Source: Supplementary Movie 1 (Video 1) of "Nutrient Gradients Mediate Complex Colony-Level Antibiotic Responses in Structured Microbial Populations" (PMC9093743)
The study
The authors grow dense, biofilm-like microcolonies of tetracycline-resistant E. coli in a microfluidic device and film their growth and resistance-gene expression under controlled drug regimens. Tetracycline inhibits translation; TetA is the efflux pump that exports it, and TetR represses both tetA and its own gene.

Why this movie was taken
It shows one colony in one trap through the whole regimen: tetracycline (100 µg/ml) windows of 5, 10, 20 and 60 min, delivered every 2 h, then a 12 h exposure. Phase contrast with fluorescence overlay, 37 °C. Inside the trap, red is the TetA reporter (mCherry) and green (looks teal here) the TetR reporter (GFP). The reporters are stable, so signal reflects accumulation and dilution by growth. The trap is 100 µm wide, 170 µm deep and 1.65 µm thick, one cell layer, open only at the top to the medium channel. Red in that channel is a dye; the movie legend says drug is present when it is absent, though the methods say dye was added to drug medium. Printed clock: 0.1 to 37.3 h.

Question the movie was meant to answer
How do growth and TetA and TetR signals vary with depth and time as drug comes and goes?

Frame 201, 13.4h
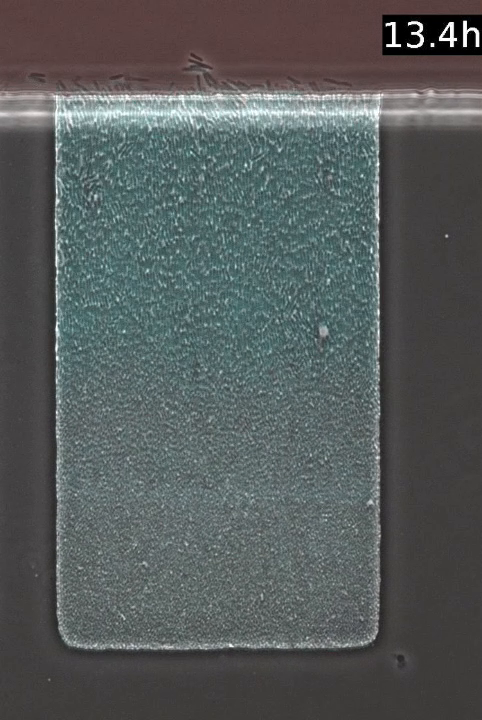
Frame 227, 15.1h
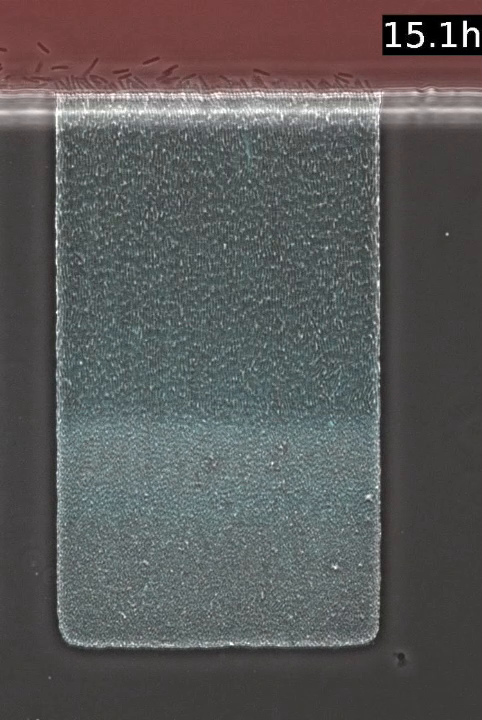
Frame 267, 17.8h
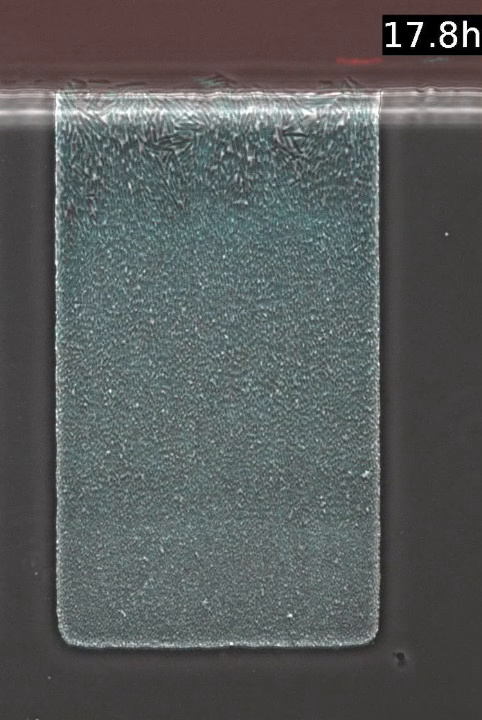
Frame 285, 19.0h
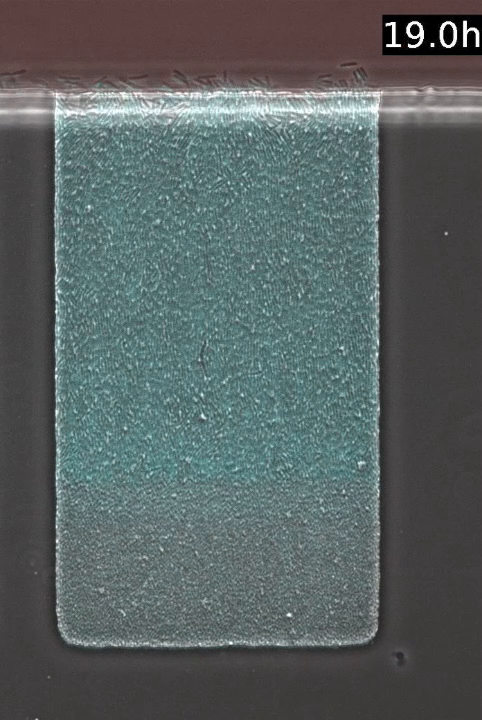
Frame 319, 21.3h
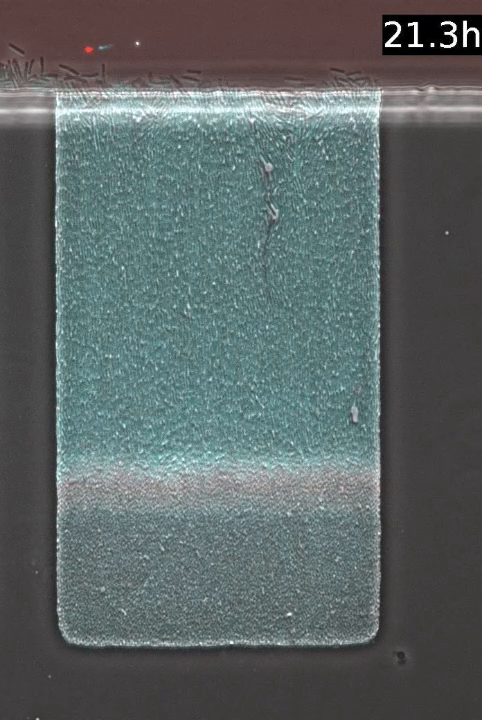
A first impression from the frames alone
The layer that stored TetA after the 60-min pulse supplies much of the population that grows through the long exposure. Frames: the TetA band forms in stalled cells by 16.0 h, its leading edge rises to about 75 µm by 17.3 h, its signal spreads and weakens, and the column above is refilled with orderly TetR-marked cells by 19.0 h while the unmarked front is lost. Inference: stalled cells act as a spatial store of pump, so the next exposure is met by a pre-armed reserve that only starts to grow when the front falters. The notes explain the replacement by nutrient release; they do not separate having food from already having pump.

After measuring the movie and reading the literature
Pump-marked sleeping layer refills colony, mostly briefly
In the one colony filmed, sleeping cells that already carry the drug pump push out the stalled front and refill the colony when the long antibiotic exposure begins, as the authors report, but the brightest pump-marked cells are flushed out within about two to three hours and later cells come from the faint lower edge of that layer.

First, what is missing: no never-exposed colony receives the 12 h exposure, and pump is never removed, so whether stored pump causes the rescue is untested. What follows is one colony with one long exposure.

The observation is real, and is a central claim of the source paper. After the 60-min tetracycline pulse a TetA layer forms below the growth boundary, spanning about 97-124 µm and peaking near 106 µm. When the long exposure starts, growth at 40-80 µm falls from 2.6 to about 1.0 doublings/h while 95-110 µm rises from 0.4 to 1.45. The band edge is carried to 65 µm at +1.0 h and 20 µm at +1.4 h. Velocimetry on phase texture, blind to colour, follows the edge until 17.3 h. Without drug, cells starting at 95 µm reach only 79 µm in an hour; with drug they reach 55-67 µm in 5 of 5 exposures.

Back-tracing gives the founders. The 19.0 h column comes from about 109-120 µm at drug onset, inside the band in 4 of 4 strips. The bright core (100-110 µm) has left by about 19.0 h, and by 21.3 h mid-column cells trace to 122-126 µm in 4 of 4 strips, where the marker excess is roughly a fifth to a third of its peak. So the reader's claim holds for the first few hours; later growth comes from the fringe. That fringe is not pump-free, since undrugged deep cells already hold more TetA than growing ones.

The causal reading is weaker. Travel from 95 to 50 µm took 1.12, 1.20, 1.08, 1.24 and 1.20 h across the five exposures, although TetA beforehand differed several-fold. Only the 60-min pulse matches the first hour of continuous drug, and there the better-armed colony did do slightly better: deeper cells (105 µm) took 1.64 rather than 1.82 h, and growth at 110-125 µm rose earlier. A modest benefit of storage is therefore possible; a large one is not seen. History and drug duration are confounded.

The paper says outright that progeny of sub-boundary, TetA-bearing cells replace the top and that previous exposures build a reserve. It plots band, kymographs and trajectories, models naive versus primed pulses, and repeats both regimens in a second trap. A 2024 paper from the group restates it. Verdict: confirmed and already reported; the only additions are the short life of the bright band and the weak dependence on store size.

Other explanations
(1) Extra stored pump is essential (reader's version): for, founders are band cells in 4 of 4 strips, and the 12 h response is modestly faster than the 60-min one in the only matched pair; against, 95-to-50 µm times overlap across 5 exposures. 22%. (2) Food position alone, pump irrelevant in the first hour: for, similar speed whatever the store; against, the front stalls in the same drug while even the less-armed boundary layer grows, and the paper measures higher TetA in slow cells before drug. Depth confounds food, pump and growth state. 17%. (3) Slow cells less sensitive for another reason, e.g. slower uptake: not testable here. 6%. (4) Optical artefact of dye, focus or display: excluded for the movement, since phase-texture PIV and colour edge agree and the drug-free control does not show it; the R-B value itself does shift by about 5 when dye leaves.

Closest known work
PMC9093743 (opened, source): same observation, founders and interpretation. Left over: founder depth as a function of time, and the comparison of replacement times over the five exposures. PMC10988634 (opened at search-word passages; same group, 2024): restates that reactivated dormant cells with higher resistance survive and repopulate the biofilm; no new colony test in the passages read. PMC12086408 and PMC4788846 (not opened, abstracts only): evolution of tet responses, and batch tetA/tetR expression; neither spatial. Schultz 2017 and Bittihn 2020 are cited by the source and were not opened.

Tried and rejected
Separating red, green and phase: B-G nearly flat, so only red minus green is readable; TetA levels are taken from the paper's plots. PIV within about 35 µm of the mouth locks onto static edge structure; velocities there are extrapolated, so exit times are approximate. PIV lags the colour edge by roughly 10 µm at 18.0 h. The 60-min colour edge is weak (gradient about 0.2, several parallel edges), so PIV traces were added for all five exposures. My first statement that storage barely matters is narrowed: the matched pair shows a small advantage. Seven literature queries found no duplicate outside the group.

